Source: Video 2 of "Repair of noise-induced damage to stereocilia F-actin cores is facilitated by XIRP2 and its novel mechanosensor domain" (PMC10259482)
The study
The authors examine damage to the actin cores of stereocilia in mouse inner ear hair cells and the role of the actin-associated protein XIRP2. In cultured fibroblasts they use a focused laser to create local strain sites in actin stress fibres, and film tagged versions of XIRP2.

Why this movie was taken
It is one of three matching movies testing full-length XIRP2, its LIM domain alone and its C-terminal domain alone. This one tests the LIM domain. Live human foreskin fibroblasts express mApple-actin (left panel, "Actin") and the EGFP-tagged LIM domain (right panel, "Xirp2 LIM"), showing the same region by spinning disk confocal microscopy. Greyscale appears inverted, so darker would mean more signal. Channels alternate, with images about every 2 s for 3 min 30 s; the printed clock is min:s. After about 30 s of steady-state imaging, a 405 nm laser illuminates a 5 µm line over stress fibres for 1.5 s. Scale bar 5 µm.

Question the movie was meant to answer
How do the actin stress fibres and the distribution of the XIRP2 LIM domain compare before and after the laser damage?

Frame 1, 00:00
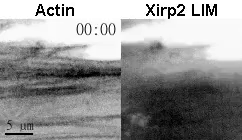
The fibroblast is holding itself under steady tension through stress fibres: bundles of actin filaments crosslinked by proteins such as α-actinin, pulled on by myosin II and usually anchored to the substrate at focal adhesions. Here mApple-actin marks several roughly parallel bundles running along the cell's edge, the thickest just inside the margin, with thinner ones deeper in. They look continuous, with no gap or frayed site, so the network appears intact before the laser.

The EGFP-tagged LIM domain behaves mostly as a soluble cytoplasmic protein. Its signal is smooth, weak in the margin and strong further in, probably because the cell is thicker there, and it does not trace the heaviest actin bundles. A small pale patch in the interior is probably an organelle that excludes it. One spot at the cell edge is enriched for the LIM domain and also has some actin; it could be a small ruffle, where more cytoplasm is stacked, rather than specific binding.

In other work, LIM domains of proteins such as zyxin recognise strained actin filaments. Cutting into a loaded bundle should concentrate force on the remaining filaments, so the experiment asks whether XIRP2's LIM domain alone can leave this soluble pool and gather at such sites.

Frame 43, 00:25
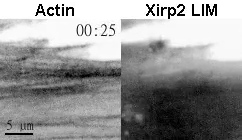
The stress fibres are holding a steady state under tension. Over 25 s the thick marginal bundles and the thinner inner ones keep their course and continuity, with no gap, recoil or thinned site. Myosin pull and anchorage therefore appear balanced, as expected before the laser fires.

The XIRP2 LIM domain stays in its diffuse pool and does not come to outline these loaded bundles. Ordinary resting tension is evidently not enough to concentrate it visibly there, although weak binding could be hidden under the strong cytoplasmic signal.

The cell is still active elsewhere. The small projection at its edge spreads outward and along the margin within the first 10 s or so, in both actin and LIM signal, which favours the earlier reading of a ruffle stacking cytoplasm. In the interior, the patch that excludes the LIM domain shifts and breaks up into smaller spots, consistent with mobile organelles or vesicles, possibly moving through the focal plane.

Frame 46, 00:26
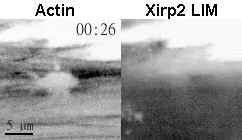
The laser has just severed, or at least drastically thinned, the loaded stress fibres, and their cut ends have sprung apart. The thick marginal bundle and the inner bundle beside it now stop at an oval, actin-poor gap. A narrow pale track across the fibres, about 5 µm long, probably marks the laser line, but the gap is about 7 µm long along the fibre axis. Bleaching of mApple probably contributes, and could hide a few filaments still spanning the gap, but alone it should leave a narrow stripe. The widening, and actin that grows denser at both cut ends of the marginal bundle, point to elastic recoil within about a second, releasing the inferred tension. Deeper fibres remain continuous, and surviving filaments around the gap probably now carry more load.

The XIRP2 LIM domain has not gathered in the break. Its signal falls across the whole cytoplasm, most strongly in a band along the laser line and less with distance. This probably reflects EGFP bleached by the laser and rapidly mixing as a soluble pool, although leakage through a damaged membrane is possible. Over one cut end, where actin has crowded together, the signal hardly falls, so LIM-containing cytoplasm may be compressed there with the recoiling bundle.

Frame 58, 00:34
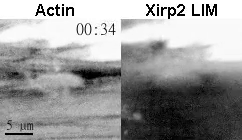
The cut stress fibres keep retracting, but ever more slowly: both ends move apart, lengthening the gap to about 10 µm, with more of the gain before 00:30 than after. After the first snap, this looks like viscoelastic relaxation, in which stored tension and myosin pull are resisted by crosslinks, substrate attachments and neighbouring filaments. Actin piles up at both ends of the marginal bundle, as a large dense block at one and a smaller clump at the other, while deeper fibres remain continuous. The gap also narrows across the fibres, from nearly 3 to just over 2 µm, as its borders swing inward, probably because neighbouring filaments take up load. It becomes less actin-poor, probably as unbleached actin diffuses in; no new bundle bridges it.

The XIRP2 LIM domain recovers within about 2 s in the interior, which supports bleaching followed by mixing of a soluble pool and weakens the leakage idea. Over the wound it behaves differently: after a partial recovery at 00:28 the signal falls again, as the pale zone lengthens with the gap. Bleaching should not deepen like that, so the cytoplasm is probably thinning or being carried away. At the denser cut end the LIM signal rises clearly above its pre-laser level and travels outward with the retracting actin. Compressed cytoplasm or weak binding to crowded filaments could explain this; nothing gathers in the gap itself.

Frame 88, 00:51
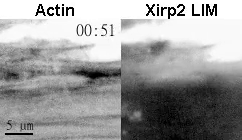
The cut ends are still creeping apart, stretching the wound into a long, tapered slit. The actin-poor gap lengthens from about 10 to about 12 µm along the fibre axis, while its width, close to 2 µm, shrinks only a little more. Actin along its deeper border, interrupted at 00:34, becomes a nearly continuous strand. Neighbouring bundles are probably being drawn in as they take up load, with some mApple-actin exchange or new assembly filling bleached stretches; the frames cannot separate these. The dense blocks at the marginal bundle's two ends drift a little further from the break, consistent with slow relaxation or myosin contraction.

The XIRP2 LIM domain still does not mark the strand bordering the gap. Over the wound its signal becomes weaker still, and the pale zone spreads along the fibre axis toward both retracted ends even though actin is returning. LIM-containing cytoplasm is therefore probably being displaced from the wound or thinned there. The LIM excess that rode on the denser cut end has moved a little further outward and largely died away, although the actin there remains dense. Stable binding to crowded filaments should have lasted, so compressed cytoplasm that then relaxed is the better explanation. About 25 s after the cut, the domain alone shows no lasting recruitment, though weak binding could be masked.

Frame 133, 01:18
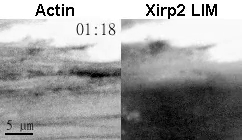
The cut network is shifting from recoil to consolidation. The dense end of the marginal bundle stops retracting and, mostly after 01:04, dense actin reaches back toward the break, joining a thin, patchy strand along the slit's outer border. At the bundle's opposite end, the smaller clump left by recoil disperses to about its density before the cut, so that crowding was temporary. The slit hardly narrows further but becomes less actin-poor, and its deeper border gains uneven, clumped actin. New filament assembly would fit, but drawn-in neighbouring bundles and exchange of bleached mApple-actin could contribute, and a continuous actin strand need not be carrying load.

The XIRP2 LIM domain remains largely diffuse and depleted around the wound. From about 01:09, however, a few faint flecks appear in that pale zone near the tip of the dense actin. They might be weak, late association, or just cytoplasm thickened there; they are far fainter than the actin build-up and not clear recruitment.

At the cell edge, the thin margin beside the ruffle draws back, leaving a sharper, actin-denser projection that also holds more LIM signal, probably through compaction.

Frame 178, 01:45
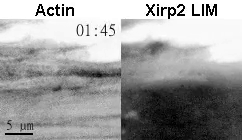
The cut network is remodelling gradually rather than recoiling. The marginal bundle's retracted end stays in place while the strand running back across the break evens out. Its densest actin becomes paler, but actin elsewhere in the cell fades too, so mApple bleaching probably explains most of this and loss of piled-up filaments at most a small part. Along the slit's deeper border, scattered actin clumps consolidate from about 01:36 into a compact focus, consistent with local contraction or assembly. The slit remains visible, so repair is incomplete.

The XIRP2 LIM domain does not outline that strand or the retracted end. The faint flecks near the tip persist but do not grow, which weakens the case for progressive recruitment. The wound also stays depleted, with the LIM-rich interior barely advancing toward it, so whatever thinned or displaced the cytoplasm there has not yet reversed.

At the cell edge, a thin sheet refills the retracted margin beside the projection, mostly after 01:36, in both signals. The projection loses its dense actin, suggesting renewed protrusion.

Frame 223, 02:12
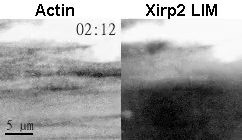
The wounded actin network keeps consolidating. The compact actin focus on the slit's deeper border lasts only briefly: by about 01:54 it is elongating, and by 02:03 it has merged with neighbouring clumps into a short strand along the fibre axis. This argues against a steadily contracting knot and suggests that filaments pulled or assembled there are being aligned by tension along the bundle, though sliding and new assembly cannot be separated here. The marginal bundle's dense end holds its place, so recoil is over, and the slit persists as a shallow actin-poor seam.

The XIRP2 LIM domain still does not gather at the break. The faint flecks near the dense tip lose definition, favouring transient cytoplasmic unevenness over growing recruitment. The LIM-rich interior now borders the new strand, but its darker edge extends well beyond it, so thicker cytoplasm is the simpler explanation; weak binding could still be hidden.

At the cell edge, the refilled sheet persists and advances slightly.

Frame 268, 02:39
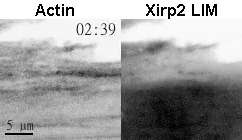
The marginal bundle is still rebuilding across the old break. Its dense actin reaches about 2-3 µm further back, becoming a narrower, more continuous strand, mostly after 02:21, even as mApple signal elsewhere slowly fades. Filaments are probably aligning or assembling along the bundle axis, although sliding of existing actin would look similar. The short strand on the deeper border becomes fainter and more diffuse, but much of this follows the general fading, so it is probably holding roughly steady rather than strengthening.

The XIRP2 LIM domain remains overwhelmingly diffuse, but from about 02:24 a faint fleck, then a short streak, lies over the marginal bundle's extending tip. The fleck sharpens through the interval and comes to coincide with a small, dense actin spot at that tip. This tempers the previous note's view that the flecks were just fading unevenness: weak association is possible, but so is local compaction of cytoplasm, and the signal is tiny beside the soluble pool. It has not risen above the level the stretch had before the cut.

At the cell edge, the refilled sheet opens a notch and, after 02:30, the projection beyond it densifies in both signals, suggesting renewed retraction and compaction.

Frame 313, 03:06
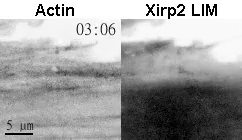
The marginal bundle has stopped rebuilding across the break and is holding what it has regained. Its tip stays in place and the dense actin behind it keeps about the same width. That actin looks paler, mostly after 02:48, but signal elsewhere in the cell fades in step, so mApple bleaching accounts for most of the change and there is no good sign that the bundle is loosening. The short strand on the deeper border likewise persists with little net change. A small actin-poor spot becomes distinct beside the tip late on, perhaps a vesicle or a local gap between filaments.

The XIRP2 LIM domain keeps its fleck at that tip, which by 03:06 is slightly oblique, while the streak along the bundle loses definition. The fleck has now lasted about 40 s, which allows weak local association, but it stops building up and does not spread along the actin; the domain remains essentially soluble more than 2.5 min after the cut.

At the cell edge, the projection thins to a slender, curved process and loses its dense actin, consistent with the compacted ruffle relaxing or its actin disassembling.

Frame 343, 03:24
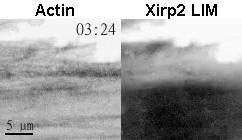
The cut network has settled into slow turnover, with the break only partly rebuilt. The marginal bundle keeps its position, with no further recoil or clear extension. Near the old break its actin stays weaker and more diffuse than in the dense part of the bundle, so it has probably not regained its original filament density. The short deeper strand becomes blurrier and patchier, suggesting loosely packed filaments that are still rearranging. The actin-poor spot beside the tip fades, favouring a passing vesicle or a transient gap.

The XIRP2 LIM domain's fleck at the tip blurs and its darkest part shifts about 1.5 µm along the bundle, as expected of a loose, changing association or of moving cytoplasm rather than a stable deposit. The LIM signal over the rebuilt stretch nevertheless stays higher than it was in the first minute after the cut, while the rest of the old wound remains depleted. Cytoplasm returning with the actin is the simplest reading, since the signal has still not exceeded its level before the cut. Almost three minutes after the cut, the LIM domain alone shows no clear, sustained recruitment to the damage, although weak binding could be masked by the soluble pool.

At the cell edge, a thin sheet fills in beneath the slender process, mostly by 03:15, in both signals. Local protrusion is thus still active, and the process now looks like the sheet's upper border.

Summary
The fibroblast carries tension in actin bundles, and the LIM domain occupies a mostly soluble cytoplasmic pool. Until 00:25 the bundles stay continuous and the domain stays diffuse, stronger in the probably thicker interior. At 00:26 the laser cuts, or at least drastically thins, the marginal bundle and its neighbour. An actin-poor gap of about 7 µm opens at once and lengthens to about 10 µm by 00:34 and 12 µm by 00:51, exceeding the laser line, so recoil contributes as well as bleaching. Actin piles up at both cut ends, and deeper bundles stay intact. LIM signal dips across the cytoplasm and largely recovers in the interior by 00:28, as expected for a bleached, mobile pool. Over the wound it then falls again until 00:51, so cytoplasm is probably displaced or thinned there.

The gap narrows across the fibres mostly by 00:34. Dense actin reaches back toward the break by 01:18 and further by 02:39, through sliding, exchange, assembly or a mixture. By 03:24 a thin, diffuse actin strand crosses the old break, which is only partly rebuilt. The cell edge protrudes and retracts throughout.

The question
The stress fibres change from continuous bundles (00:00–00:25) to recoiled ends around a gap (00:26–00:51), then to a partly refilled seam (01:18–03:24). The LIM domain shows no clear, sustained recruitment. It is depleted over the wound, its excess at one retracted end (00:34) is largely gone by 00:51 while the actin there is still dense, and a faint fleck on the rebuilding tip (02:39) has blurred and shifted by 03:24. LIM signal over the rebuilt stretch recovers but never exceeds its level before the cut.

The movie answers clearly for the actin. For the LIM domain it rules out strong recruitment in this cell, but weak binding could be masked by the bright soluble pool. The matching movies help: the C-terminal domain builds up strongly along the damaged stretch, visibly by 00:51 and heavily by 01:18, whereas the full-length protein leaves its break pale. The assay can therefore reveal recruitment, and the C-terminal region is the part that responds, though each is one cell and the LIM cell has a much brighter diffuse background. In other work, LIM-domain proteins such as zyxin gather at stress fibre strain sites within seconds [PMC3749209], so this LIM domain does not behave like zyxin here.

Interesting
1. Actin piles up at both cut ends of the marginal bundle (00:34), but the smaller clump disperses by about 01:18 while the larger block persists and dense actin spreads back from it. Uneven anchorage or crosslinking could explain the asymmetry. I am fairly sure of the pattern, unsure of the cause. Test: label paxillin and α-actinin, inhibit myosin II, and use photoactivatable actin to separate sliding from assembly.

2. LIM signal over the wound keeps falling for about 20 s after the rest of the cell has recovered, while an excess rides outward on one retracting end and then fades. Recoil may drag and squeeze cytoplasm along with the bundle; weak binding to crowded filaments is the alternative. Moderate confidence in displacement. Test: co-express a soluble fluorescent volume marker, which should show the same pattern if no binding is involved, and compare with bleaching that does not cut.

3. The ruffle at the cell edge is rich in LIM signal throughout although its actin is modest, and in the neighbouring projection actin and LIM signal rise together (02:39). Stacked cytoplasm is likeliest; binding to ruffle actin is possible. Low confidence in binding. Test: compare the LIM signal with a soluble fluorescent volume marker, and measure its local mobility by FRAP.

